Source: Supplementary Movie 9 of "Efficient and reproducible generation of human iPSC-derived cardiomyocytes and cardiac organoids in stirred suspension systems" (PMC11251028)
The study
The authors differentiate human iPSCs into cardiomyocytes in a stirred bioreactor, in spinner flasks or in standard monolayers, and compare the cells' structure and function, including in 3D engineered heart tissues (EHTs).

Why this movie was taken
It is part of the tests of EHTs at different pacing rates. One EHT is shown, cast in a fibrin-type gel from frozen and thawed bioreactor-derived cardiomyocytes (control line WTC-Cas9), after 41 days in culture. Cells carry the light-gated channel ChR2-YFP, delivered by adenovirus; blue LEDs above the plate deliver pulses at 4 Hz. The bath is probably Tyrode solution. The view is greyscale, from below, through a 561 nm long-pass filter; no fluorescent marker is read out. The methods track movement of the EHT's posts to calculate force. Single panel, 320 frames; the methods give 30 frames per second, but no clock is printed. Scale bar 1 mm.

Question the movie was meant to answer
Does the tissue respond to light pulses at this rate, and if so how regularly and with what movement?

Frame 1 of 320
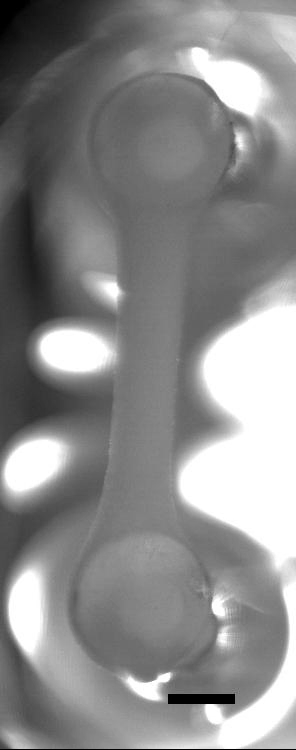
This engineered heart tissue is a strip of human iPSC-derived cardiomyocytes in a fibrin-type gel, anchored around two flexible posts. Over 41 days the cells have evidently compacted the gel into a continuous band about 1 mm wide and 5 mm long between its anchors, flaring where it wraps each rounded post end. Single cells and sarcomeres are not resolved, so alignment along the band is likely but not shown.

Blue light should open ChR2, letting cations in and depolarizing the membrane. Sodium and L-type calcium channels then carry the action potential, gap junctions spread it, and calcium released from the sarcoplasmic reticulum drives cross-bridge cycling. Shortening pulls the posts together; as calcium is pumped away, their elastic recoil re-stretches the tissue, so post movement reports force.

Pacing at 4 Hz leaves 250 ms, about 7.5 frames at 30 frames per second, for each cycle. Cells must recover excitability and clear calcium in that time; otherwise the tissue could skip pulses, alternate strong and weak beats, or relax incompletely.

The band is now intact, attached at both ends and fairly straight, consistent with resting tension. One frame cannot say whether it is relaxed or mid-beat, nor whether light has captured it.

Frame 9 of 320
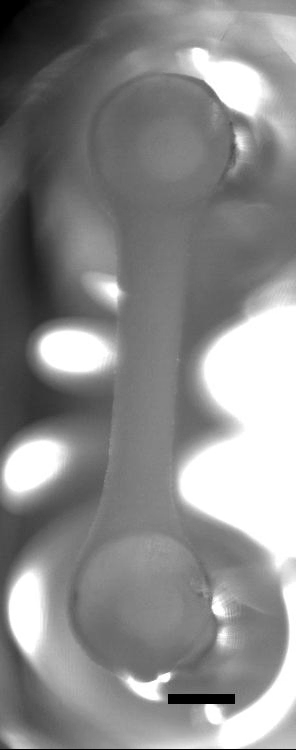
The tissue completes one contraction and relaxation here, so it generates enough force to bend its posts. From frame 1, both post ends are drawn inward along the band, reaching their closest separation around frames 4 to 5, still mostly drawn in at frame 6, then back out by frames 8 to 9. Each end moves roughly 0.1 mm. Both ends move together, but this says little about electrical coupling, because tension in a continuous band pulls on both posts even if only part of it contracts.

Shortening takes about 120 ms and recoil about as long. Underneath, calcium release probably drives cross-bridge pulling, then reuptake by SERCA and extrusion by the sodium-calcium exchanger let the posts re-stretch the tissue. The ends return to nearly their frame 1 positions, so frame 1 was close to the relaxed end of a cycle, though some residual tension at this rate cannot be excluded.

The roughly 8-frame cycle matches the 4 Hz interval, but one beat without visible pulses does not prove capture.

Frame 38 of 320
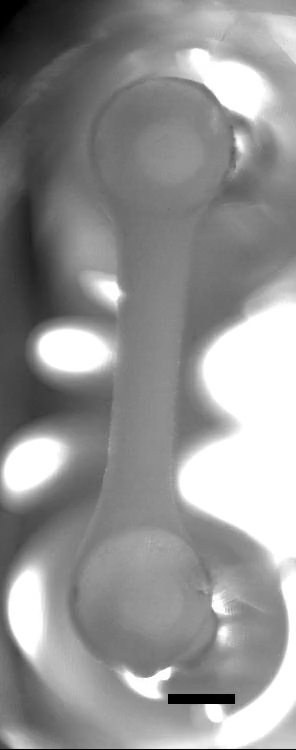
The tissue has kept beating at nearly the same strength, and this frame catches it already well into relaxation, with roughly 40% of the pull released. Four contractions pass since frame 9, peaking near frames 12, 20, 28 and 36, so none is skipped. In the last one, the posts are furthest out at frame 32, the tissue pulls through 33 to 35, peaks at 36 and is yielding by 37.

The relaxed position at frame 32 matches frame 9, so resting tension has not visibly built up. Calcium removal and cross-bridge detachment are therefore probably keeping pace, although full relaxation lasts only about one frame before the next shortening.

The whole view brightens for this single frame, over tissue and bath alike, which is probably a blue pulse caught by the camera rather than a change in the cells. If so, light arrives while the tissue is still half contracted, to trigger the beat after this one. Beats come every 7.85 frames, which is 4 Hz if the camera ran near 31 frames per second.

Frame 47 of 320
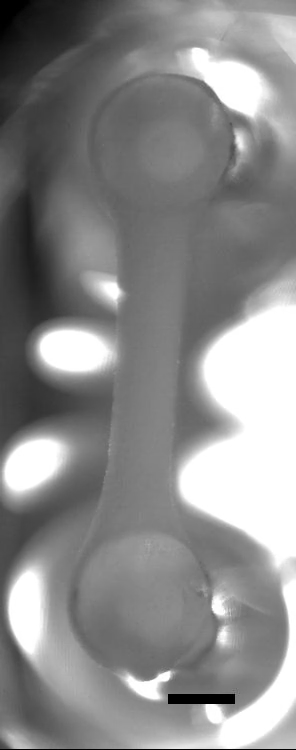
The tissue finishes relaxing, contracts again and is more than 80% re-stretched by this frame, so it completes another beat without a skip. Its posts are furthest out at frame 40 and already about a third of the way in at 41. They are pulled well in by 43, closest at about 44, slightly released at 45 and mostly out at 47. Both ends again move together, with no visible lag at this frame rate.

This peak comes 8 frames after the last and reaches a few percent less far. The six beats so far alternate slightly between larger and smaller, by 2 to 3% of the pull, about 5 micrometres. Calcium release and reuptake therefore probably recover enough to sustain force, but perhaps not quite equally on every beat.

A second single-frame brightening appears at 46, 8 frames after the one at 38 and again about halfway through recoil. One pulse per beat at the same phase is what light capture predicts, and makes a spontaneous rhythm less likely.

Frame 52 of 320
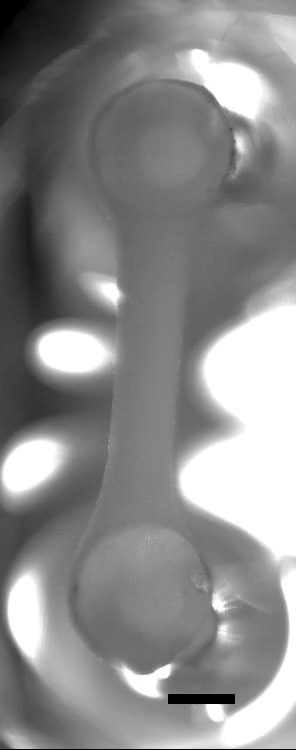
The tissue goes from fully relaxed to the top of its next contraction, and this frame catches it at peak shortening. Its posts are furthest out at frame 48, already over a third of the way in by 49, and about three quarters in by 50. They are nearly closest at 51 and closest at 52, each roughly 0.1 mm inward of its frame 48 position, with both ends moving together.

The steep pull over two frames probably reflects near-synchronous calcium release and cross-bridge recruitment along the strip. The brief plateau would be force balancing post stiffness while calcium is already falling.

The peak follows the last by about 8 frames and reaches slightly further, again the larger member of the small alternation. Over the three latest peaks, spacing is close to 7.85 frames. The pull begins about two to three frames after the brightening at 46, a plausible delay for light, action potential, calcium release and force to follow one another.

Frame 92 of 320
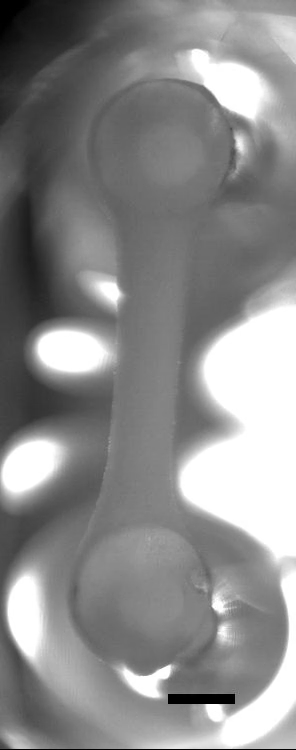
The tissue is still contracting with nearly the same reach and timing, and this frame catches it just past peak, with about a tenth of the pull released. Five beats have passed since frame 52 with none missing. In the latest cycle, the posts begin to recoil from about frame 84, are furthest out at 87, start inward by 88, travel most at 89, and are closest at about 91. Each end still moves roughly 0.1 mm, both together.

The tissue is fully re-stretched for only about one frame before shortening resumes. Calcium removal and cross-bridge detachment therefore probably finish just in time, with little diastolic reserve at this rate, yet force has not visibly faded.

Peaks at about 52 and 91 keep the spacing at 7.85 frames. No brightening falls in this stretch. That need not mean the pulses stopped: a pulse shorter than a frame would be caught only when it overlaps the exposure, and the rhythm continues unchanged.

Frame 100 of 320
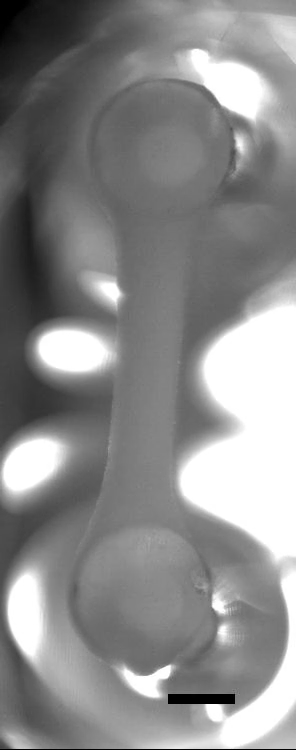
The tissue relaxes and contracts once more, so another full beat passes with no skip or weakening. Its posts are already about 40% recoiled by frame 93, furthest out at 95, and more than a quarter of the way in by 96. The inward pull is well under way by 97, and both ends are closest at 99. At 100 they have just begun to yield. Each end again moves roughly 0.1 mm.

This beat reaches slightly further than the one at 91, continuing the 2 to 3% alternation. In cardiac models, such alternation can come from uneven refilling of the sarcoplasmic reticulum or from incomplete recovery of its release channels (PMC3563653). Either is possible here, but calcium is not recorded. The tissue is near full stretch for only about one frame, so its relaxation reserve is short.

A single-frame brightening returns at 93, 55 frames after the one at 38, which is seven beats. It again falls about two frames after peak, so pulse and beat are keeping the same phase.

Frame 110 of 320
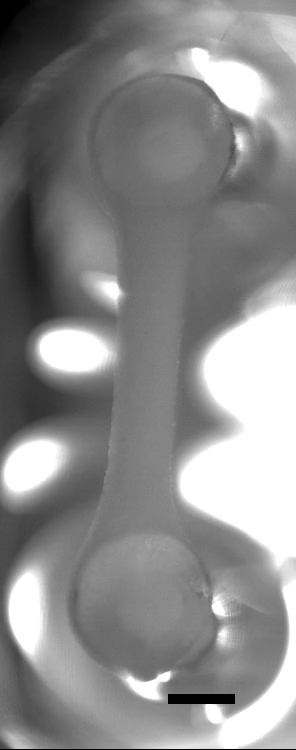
The tissue relaxes, contracts and relaxes again, ending this interval about 85% re-stretched with no skipped beat. Its posts recoil most of the way by frame 102 and are furthest out at 103. Both are pulled well in by 105, closest at about 107 and still largely held at 108. They are about half released at 109 and mostly out by 110. Each end again travels roughly 0.1 mm.

Most of the inward pull and most of the recoil each take only about two frames, on either side of a short hold. Force therefore falls about as quickly as it rises. This probably reflects fast calcium removal and cross-bridge detachment, with the posts' stored elastic energy helping to lengthen the tissue.

The full stretch at 103 argues against residual tension building up between beats so far. A brightening at 101 comes 8 frames after the one at 93 and at the same half-recoiled phase, so each of these two beats is preceded by its own pulse.

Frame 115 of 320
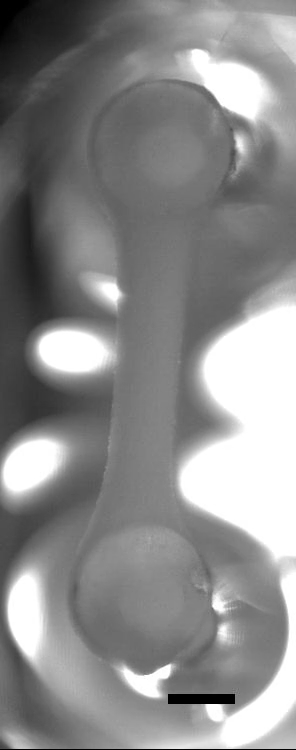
The tissue starts from nearly full stretch and contracts again, so this frame catches it at peak shortening with no beat missed. Its posts are outermost at frame 111, nearly halfway in by 112, about four fifths of the way in by 113, and closest at 114 to 115. Both are held there, each roughly 0.1 mm inward of its frame 111 position.

Together the ends close by about 0.2 mm, only about 4% of the band's free length. Such limited shortening is expected when cardiomyocytes pull against elastic posts: load rises as the posts bend, so shortening probably slows as cross-bridge force approaches post stiffness. That would explain the fast early pull and slower finish, although falling calcium could also contribute.

This peak comes about 8 frames after the last. Its reach is within a few percent, so rhythm and strength remain steady, consistent with light capture.

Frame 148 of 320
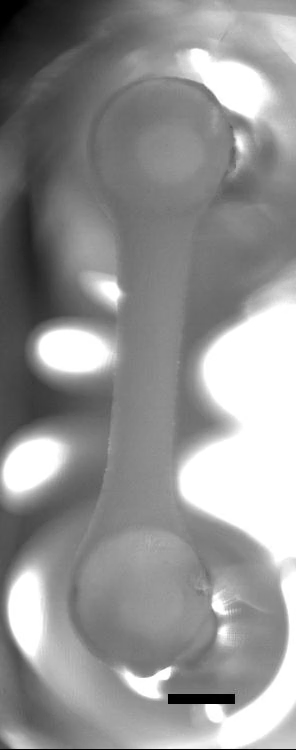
The tissue keeps its beat across this stretch and is now relaxing quickly: each post end has sprung back roughly 40% of its excursion from peak shortening. Four beats pass with none missing, peaking near frames 122, 130, 138 and 146. In the last cycle, the posts are already recoiling at frame 140, are furthest out at about 142, and a quarter of the way in by 143. Most of the pull comes by 144 to 145, and both ends stay near their closest separation through 147.

That hold, two to three frames, takes about a third of the cycle, whereas full stretch lasts only about one. Probably cross-bridges keep bearing the post load while calcium is already falling, then detach fast enough for elastic recoil to finish before the next activation. The 146 peak reaches as far inward as the 114 peak, so force has not visibly faded.

The view brightens again in this single frame, 55 frames after 93, or seven beats. Pulse and beat are therefore still locked in phase, which supports light capture strongly.

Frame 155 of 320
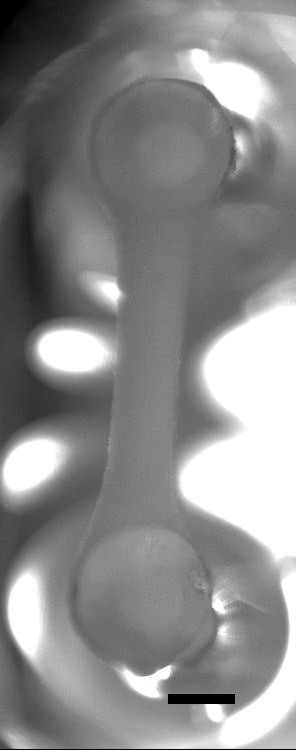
The tissue finishes relaxing and contracts again, with no beat skipped, and this frame catches it just past peak shortening. Its posts recoil mostly by frame 149, are furthest out at about 150 and are already a third of the way in by 151. Both are pulled well in by 153, closest at about 154 and largely held at 155, each again roughly 0.1 mm inward.

The peak follows the one near 146 by about 8 frames with slightly smaller reach. To fire this often, the cardiomyocytes must repolarize and free their sodium channels from inactivation within about 250 ms. In optically paced human iPSC-derived cardiomyocytes, field potentials were about 25% shorter at 2.5 Hz than at 1 Hz (PMC5575076). Similar action potential shortening probably helps here too, though voltage is not recorded.

Spontaneous rates in human iPSC-derived fibrin tissues are much lower, 49 beats per minute in one control set after four weeks (PMC10730631). An intrinsic rhythm at this rate is therefore unlikely, which adds to the phase-locked pulses as evidence for light capture.

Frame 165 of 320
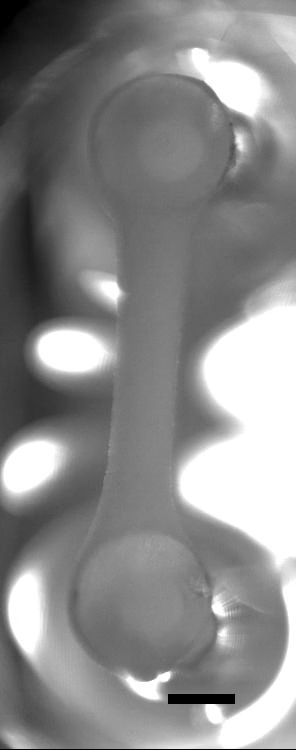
The tissue relaxes, contracts and nearly relaxes again, adding another complete beat with no skip or weakening. Its posts are half recoiled at frame 156, mostly out by 157 and furthest out at about 158. The inward pull is well under way by 160 and closest at about 162. The tissue still holds most of that pull at 163, then releases it quickly, so both ends are nearly out by 165, close to their frame 157 positions. Each again moves roughly 0.1 mm, and the peak follows the last by about 8 frames.

A brightening at 156 comes 8 frames after the one at 148, so probably each beat has its own pulse. ChR2 must then close and recover between pulses. Known ChR2 closes within roughly tens of milliseconds, well inside a 250 ms cycle, but a model predicts its available peak current falls by about a fifth over 100 s of 2 Hz pulses (PMC3772068). The steady pull does not exclude such a decline: as long as depolarization reaches threshold, sodium channels regenerate a full action potential. ChR2 current is not measured here.

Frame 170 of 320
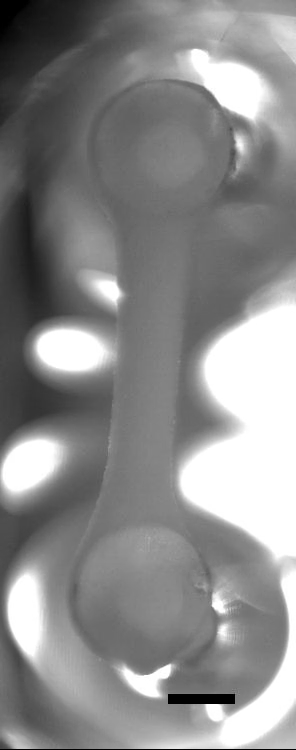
The tissue finishes re-stretching and contracts again, with no beat missed, and this frame catches it at peak shortening. Its posts are furthest out at frame 166 and already over a third of the way in by 167. About three quarters of the pull is done by 168, and both ends are at or near their closest separation at 169 and 170, each again about 0.1 mm inward. This peak follows the one near 162 by about 8 frames with slightly smaller reach, still consistent with light capture.

The fast rise suggests that many cardiomyocytes develop force within one or two frames. Light reaching the whole strip could trigger them almost together, or an action potential could spread quickly through gap junctions; about 30 ms per frame cannot separate these.

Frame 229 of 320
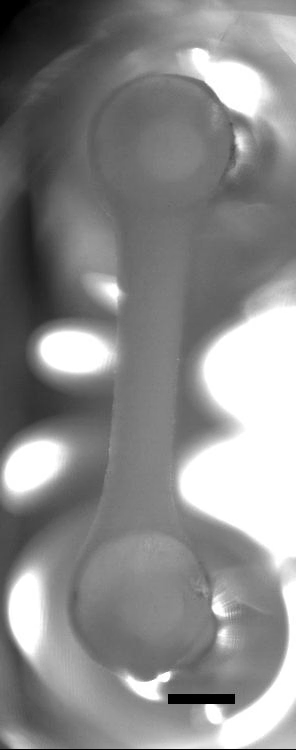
The tissue is holding both its pull and nearly its resting length after this longer stretch of beating, with no visible fatigue or contracture. Seven beats pass since frame 170 with none missing. In the last cycle, its posts are outermost at frame 221 and already about halfway in by 222. The tissue pulls them most of the way in by 223, closest at 224 to 225, then releases them partly by 226 and about half by 227, until they are nearly out at 228 and at 229 have just begun to move in again. The peak is within a few percent of frame 170, and the excursion is still roughly 0.1 mm per end. Calcium cycling and energy supply therefore probably remain balanced from beat to beat.

The rhythm has stayed at 7.85 frames since the first peak, 28 beats with little phase drift, as an external clock would produce. Brightenings at 195, faintly, and at 203, fully, fall at the same half-recoiled phase as the earlier ones. A steady intrinsic pacemaker would have no reason to hold that phase, so light capture is now the best explanation.

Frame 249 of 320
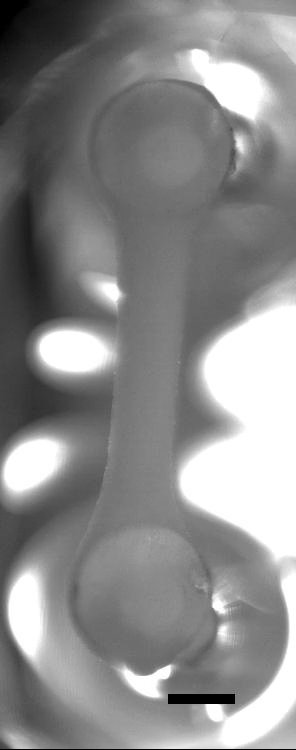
The tissue keeps its rhythm and reach through three more beats, peaking near frames 232, 240 and 248, and this frame catches it just past peak shortening. Both post ends are still drawn in at frame 241, recoil through 242 and 243, are furthest out at 244 and have moved only a little by 245. The tissue pulls them in through 246 and 247, brings them closest at about 248, and still holds most of that at 249, each close to 0.1 mm inward of its frame 244 position. Calcium release and removal are therefore probably still balanced.

The spacing extends the same rhythm to about 31 beats of 7.85 frames.

The exact camera rate decides whether this is 4.0 or 3.8 Hz, but not whether the tissue follows the light. The presumed pulses seen so far recur at multiples of the same 7.85 frames, so beat and pulse share one clock whatever the frame rate. A rate near 31 frames per second would make that clock 4 Hz.

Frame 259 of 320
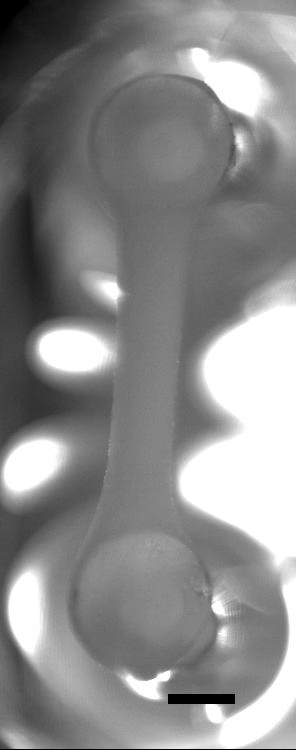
The tissue relaxes, contracts and relaxes again, with no skipped or weakened beat in this interval. Its posts recoil mostly by frame 251 and are furthest out at about 252. The tissue pulls them well in by 254, brings them closest at about 256 and has released only a little by 257. By 259 they are more than three quarters released. Brightenings at 250 and, more weakly, at 258 mark the middle of two successive recoils, so a pulse again accompanies each beat.

The quick recoil again suggests that calcium removal and cross-bridge detachment finish before the next activation takes mechanical effect. The frozen and thawed cardiomyocytes in this tissue therefore retain or have rebuilt enough contractile and calcium-handling machinery to sustain this rate. Whether 4 Hz strengthens or weakens each beat cannot be judged here: that needs the same tissue at slower pacing, with post stiffness to convert movement into force.

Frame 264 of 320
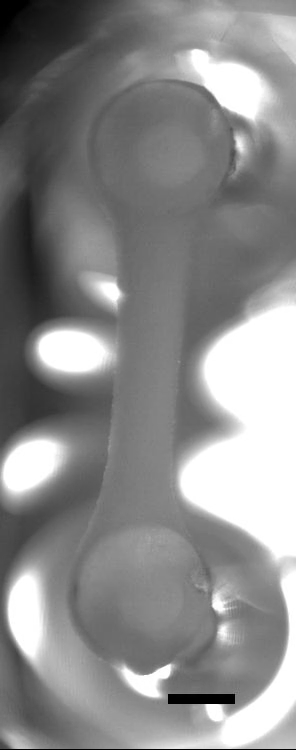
The tissue completes its re-stretch and contracts again, with no beat skipped, and this frame catches it at peak shortening. Its posts are furthest out at frame 260 and already over a third of the way in by 261. The tissue has moved them about three quarters of the way by 262, nearly all of it by 263, and brings both ends about 0.1 mm inward by 264. This peak follows the last by about 8 frames, still consistent with light capture.

The tissue's diastole is very short: only frame 260 lies near full stretch, between recoil at 259 and renewed pulling at 261. The presumed pulse at 258 came before this, so the cardiomyocytes probably regain sodium-channel availability while still relaxing mechanically.

The two ends travel roughly 0.09 and 0.12 mm. One continuous band loads both posts, so this difference more likely reflects post stiffness or how high the tissue sits on each post. It cannot show whether force is generated evenly along the strip.

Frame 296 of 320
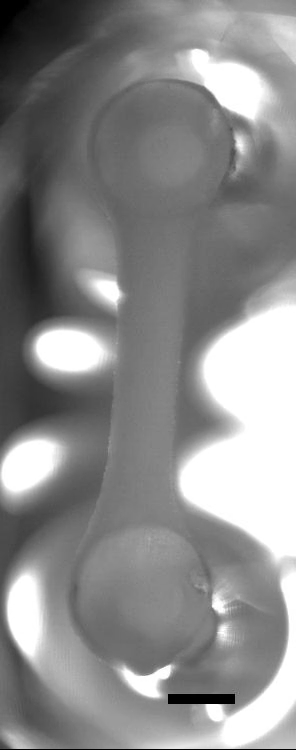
The tissue sustains its beat through four more contractions, and this frame again catches it near peak shortening, with both post ends close to their frame 264 positions. In the last cycle, the tissue has just begun to yield at frames 288 to 289. Its posts recoil through 290 and are furthest out at 291. It starts pulling by 292, is more than halfway in by 293, close to peak at 294, closest at about 295, and still holding at 296. Each end again travels about 0.1 mm.

The gap since the peak near 264 fits four beats of about 7.85 frames, so the rhythm has drifted little since the start, consistent with light capture.

Each action potential brings in sodium, and ChR2 would add more. If the sodium pump fell behind, sodium-calcium exchange would export less calcium and resting tension could creep up. The relaxed separation has in fact shortened very slightly since the start, by about 3% of the excursion, close to the limit of what can be resolved. That would fit a trace of residual tension but no overload, and roughly ten seconds is too short to test endurance.

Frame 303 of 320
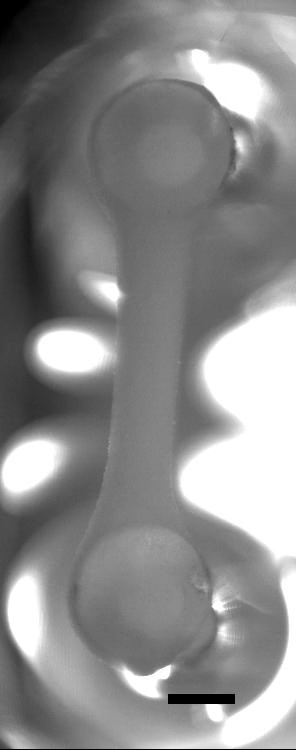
The tissue relaxes and contracts once more with no skipped or weakened beat, and this frame catches it just past peak shortening. Its posts are about a third recoiled at frame 297, mostly out by 298, furthest out at about 299 and starting inward at 300. By 301 the tissue has pulled both ends nearly all the way in, and they are closest at about 302. That jump is too large for one frame of normal pulling, so the recording probably lost a frame between 300 and 301. The short gap of 7 frames from the last peak is therefore not an early beat, and the rest between beats was normal.

This beat reaches slightly further than the one before, so the small alternation continues. In other cardiac work, uneven refilling of the sarcoplasmic reticulum or incomplete recovery of its ryanodine receptors can produce alternating beats. Here the effect is so slight that calcium release must be nearly equal each time.

A brightening at 297 again marks mid-recoil. Allowing for the lost frame, the rhythm since the first peak is 38 beats of 7.85 frames.

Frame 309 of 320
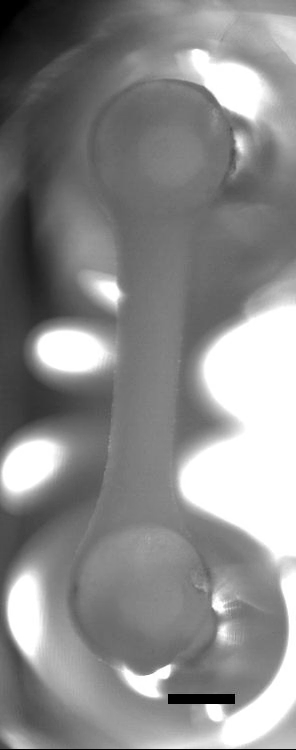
The tissue relaxes fully and is already close to the top of its next contraction, so it completes another turnaround with no skip. Its posts are about 40% recoiled at frame 304, mostly out by 305 and furthest out at 306. They are already a third of the way in at 307 and about 70% in by 308. By 309 both are back close to their frame 303 positions, each having travelled roughly 0.1 mm out and in again. A brightening at 304 marks mid-recoil, one beat after the last when the probable lost frame is counted.

The matching positions probably hide different calcium states. At 303 the cells were just past peak force with calcium likely already falling, whereas at 309 force is still developing.

Because the posts re-stretch the band to nearly the same length each time, each beat starts from a similar preload. In heart muscle, starting length tunes force through length-dependent activation, so a constant preload probably helps keep successive beats nearly equal. The recurring pulse phase continues to support light capture.

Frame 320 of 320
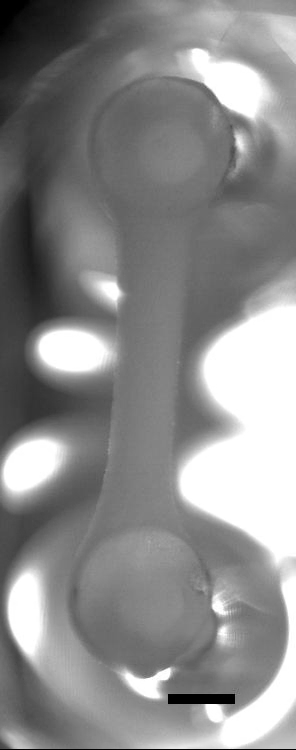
The tissue peaks at frame 310, relaxes, contracts and begins to relax again, so its last visible cycle is as complete as its first. Its posts are partly recoiled at frame 312, furthest out at 314 and already over a third of the way in by 315. The tissue pulls them most of the way by 316 and brings them closest at about 318. By 320 both ends have sprung back about 0.04 mm from their frame 309 positions, close to where they were at 312.

From first peak to last, the tissue makes 41 beats, 7.85 frames apart once the probable lost frame is counted, with roughly 0.1 mm of travel per end and no fading. Larger and smaller beats alternate by only about 2.5%, and the relaxed length shortens by only a few percent. Calcium release and removal therefore probably stay close to balanced throughout this short record.

Together with the brightenings at a fixed phase, this supports one-to-one following of the light, at 4 Hz if the camera ran near 31 frames per second. Final proof would need a recorded pulse trigger, or a rhythm that changes when pacing changes or stops.

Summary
This engineered heart tissue is a band of human iPSC-derived cardiomyocytes anchored on two flexible posts. In such cells, ChR2 opening depolarizes the membrane, the action potential releases calcium, and cross-bridges shorten the band. Calcium removal then lets the bent posts re-stretch it. Here only post movement is measured.

From frame 1 to 320 (about 10 s), the tissue beats 41 times, once every 7.85 frames, with no beat missing. One frame was probably lost between 300 and 301, so the apparently early beat there is not real. The two ends move in by about 0.09 and 0.12 mm, together about 4% shortening. A typical beat starts near frame 88, peaks at 91 and is fully released by 95. Frame 92 is just past peak, frame 1 relaxed, and frames 38, 148 and 320 about 40% or more released. Reach does not fade. Relaxed length shortens by about 3% of the excursion, close to the limit of resolution.

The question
The movie answers yes on regularity and movement, and very probably yes on light response. The tissue beats evenly without skips (frames 1, 92, 155, 259).

Single-frame brightenings at 38, 46, 93, 101, 148, 156, 195 (faint), 203, 250, 258, 297 and 304 cover tissue and bath alike. They fit a 7.85-frame clock, the same as the beats, always about two frames after peak. Brightenings like these are absent from the paper's two movies of day 29 engineered heart tissues, which carry no pacing label. They are probably LED pulses caught only when they overlap a short exposure. This fixed phase strongly supports one-to-one capture, whatever the frame rate; at 4 Hz it implies about 31 frames per second. The day 29 tissue from the same type of cells beats only every 19 frames or so. Other human tissues have followed blue pulses to 3.5 Hz, and some to 4 Hz or slightly above (PMC10730631). There is no same-tissue unpaced control or force value.

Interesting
First, the presumed pulses fall while the tissue is still about half contracted, and renewed pulling is visible about 2 to 2.5 frames (60 to 80 ms) later. The cells may regain excitability before they relax mechanically. Confidence is moderate, because the pulse source is inferred. Record LED trigger, membrane voltage and force together at high speed.

Second, the tissue stays within a tenth of peak for about two frames but within a tenth of full stretch for only about one. Relaxation could therefore limit faster pacing. The timing is fairly certain, the cause is not. Image calcium with force, partly inhibit SERCA, and raise the rate until beats fail or tension builds.

Third, larger and smaller beats alternate by about 2.5% (5 micrometres) through nearly the whole record, at both ends. The day 29 tissue, beating slower, shows no such alternation. This may be the first trace of mechanical alternans near the tissue's limit, from incomplete calcium refilling or release-channel recovery, but alternating pulse strength is not excluded. Confidence is good for the movement, low for the cause. Track posts with calcium imaging while stepping the rate up and down.

